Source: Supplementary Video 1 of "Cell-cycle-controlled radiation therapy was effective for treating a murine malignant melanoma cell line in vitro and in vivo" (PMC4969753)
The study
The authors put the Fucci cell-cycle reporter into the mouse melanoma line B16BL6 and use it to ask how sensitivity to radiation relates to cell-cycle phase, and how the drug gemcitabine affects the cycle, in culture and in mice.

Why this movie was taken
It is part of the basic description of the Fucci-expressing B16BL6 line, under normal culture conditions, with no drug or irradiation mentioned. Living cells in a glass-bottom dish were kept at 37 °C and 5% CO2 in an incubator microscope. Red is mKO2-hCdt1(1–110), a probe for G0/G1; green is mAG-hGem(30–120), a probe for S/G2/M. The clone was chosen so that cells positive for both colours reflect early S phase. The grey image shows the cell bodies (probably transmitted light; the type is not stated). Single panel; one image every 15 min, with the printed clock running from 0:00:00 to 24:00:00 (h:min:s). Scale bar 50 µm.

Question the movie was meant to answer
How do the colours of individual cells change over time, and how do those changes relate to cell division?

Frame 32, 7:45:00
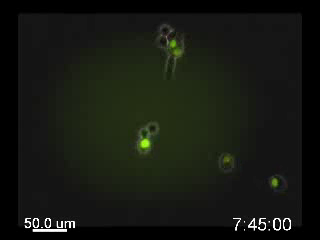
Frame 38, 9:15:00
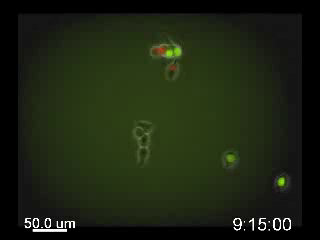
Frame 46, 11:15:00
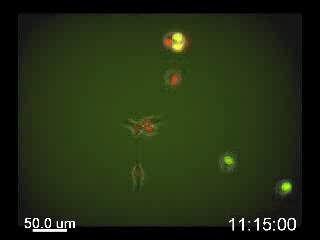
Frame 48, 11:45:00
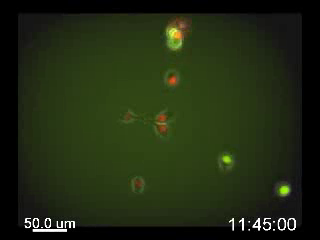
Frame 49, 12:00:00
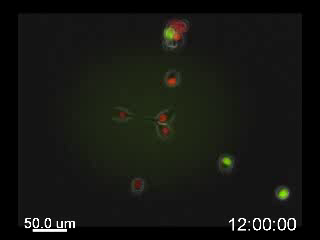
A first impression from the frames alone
Fine strands join related cells many hours after division, with none clearly seen between unrelated touching cells. Seen: thin straight strands span tens of micrometres between separated cells, and each clear example lies within one starting family. The distant parental sisters have one at 6:00-6:45, although their birth preceded the movie. The outer distant daughters have one more than 9 h after birth. The upper central daughter sat against the unrelated isolated daughter from 19:00, but no comparable strand to it or its progeny was clear. Established: midbody bridges usually part within a few hours. Inference: these may be persistent intercellular bridges, or long membrane tethers kept from the last contact between sisters. The alternative is retraction fibres, seen mainly within families because sisters start in contact and then pull apart.

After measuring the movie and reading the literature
Thin strands form when touching cells separate
In one day-long movie of melanoma cells, related cells that had been touching were joined by thin strands as they moved apart; at least one strand probably joined cousins rather than sisters, so not every strand can be a simple leftover of cell division.

Two limits come first. Whether unrelated cells make strands is untested: there were no clean cases of unrelated cells touching and then separating. Mechanism is also untested, because nothing labels membrane, actin, tubulin or the midbody, and there is no second movie.

The strands themselves are real. In 4 of 4 scored pairs a dark line scores several to about ten grey levels, against near zero beside it, and falls in the frame after loss. Two more links were seen by eye. All six come from two of four starting families. Two sister pairs, the central and outer daughters, are joined about 11-13 h after birth, with nuclei up to about 70 um apart.

Age does not by itself make these bridges left over from division. An ordinary young link joins the lower parent's newborn sisters at 9:45-11:15 and is gone about 2.5 h after birth. The next strand, at 12:00-13:00, probably joins cousins. Its left cell matches the bottom cell in red, better than either right-hand cell, in 7 of 7 frames 47-53, and the left and bottom cells later divide in the same 15 min interval, whereas the right-hand cells divide earlier and later. Green onset did not help, and two later frames (54, 57) went the other way when red had equalised. The cells passed through a crowd, so kinship stays inferred. One ordinary midbody bridge cannot join cousins. At 21:45 a newborn is linked to its aunt after a period with no clear strand, although a faint residual score means it may only have thinned.

In 3 of 3 observed losses the cells make the largest step apart of their track, 13-16 um. This suggests tension, but one loss coincides with mitotic rounding, and a tense midbody bridge would recoil too.

The simplest account is that touching cells draw out tethers or retraction fibres as they migrate apart. Tethers left by separating cells (PMC6997949; PMC13237313) and respreading along retraction fibres (PMC7614879) are known. However, both late sister pairs stayed close from birth, so a long-lived bridge in those two is not excluded. Apparent family restriction may simply reflect who was in contact.

Figure 1b already shows daughters joined by a strand at about 2-4 h, without comment in the passages read; the supplement adds nothing. This is a real, ordinary phenomenon in one field. Mixing two labelled clones, with a midbody marker, would decide it.

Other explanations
1. Mixed origin, about 0.20: some sisters keep an unabscised bridge for about 11-13 h, while cousin and aunt links are contact tethers. 2 of 2 late sister pairs fit; needs midbody label.
2. Persistent midbody bridges in all pairings, about 0.08: opposed by the probable cousin strand. It could survive only if the lineage assignment is wrong, or if the aunt link is an old sister bridge inherited by one newborn.
3. Actively grown protrusions, about 0.05: the newborn-to-aunt extension at 21:30-21:45 could be one, but follows the old strand direction.
4. Compression or display artefact, about 0.02: opposed by lateral controls in 4 of 4 scored pairs and by persistence over frames.
Kin specificity is a separate claim: untested. Sparse plating means contacts followed by separation were mostly among relatives.

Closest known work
Nearest, PMC6997949 (opened, passages): review stating that nanotubes can remain as tethers when two attached cells move apart, that this resembles intercellular bridges, and that Xenopus blastomere projections first formed between sisters, were stretched by separation and lasted hours through several divisions. Same: strands after separation, sister bias, persistence. Differs: embryos, with actin and transfer evidence. Left as new: only the cell line and a probable cousin/aunt example, unlabelled.
PMC13237313 (opened, passages): cell dislodgement is one of two main nanotube formation routes. Same route; open-endedness untested here.
PMC7614879 (opened, passages): daughters respread along retraction fibres; like the newborn-to-aunt extension; other cells.
PMC8781846 (opened, passages): HeLa/A549 mitotic bridges 5-30 um and a thin link from a mitotic to an interphase cell; no many-hour follow-up.
PMC5823655 (abstract only): long-lived midbody bridges severed by tension in fibroblasts, under non-adherent conditions.
Nine searches, two aimed at melanoma, found no kin-resolved B16 strands.

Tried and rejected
Artefact: rejected by lateral control lines. First scale (45 px, from the label text) was wrong; corrected to 34 px. Illumination as the cause of the dim left nucleus: rejected as sole cause because the left/right ratio rises to 0.9. Green onset as a lineage tag: did not discriminate. Frames 54 and 57 went against the left-bottom match, when all cells had nearly equal red. Automatic gap measurement for the isolated daughter merged halos and was not used. Division crop in a check missed the left cell; redone in a check. Tracks in a check were radius-limited after frame 53, so that jump is approximate; peak positions in a check give a larger one.

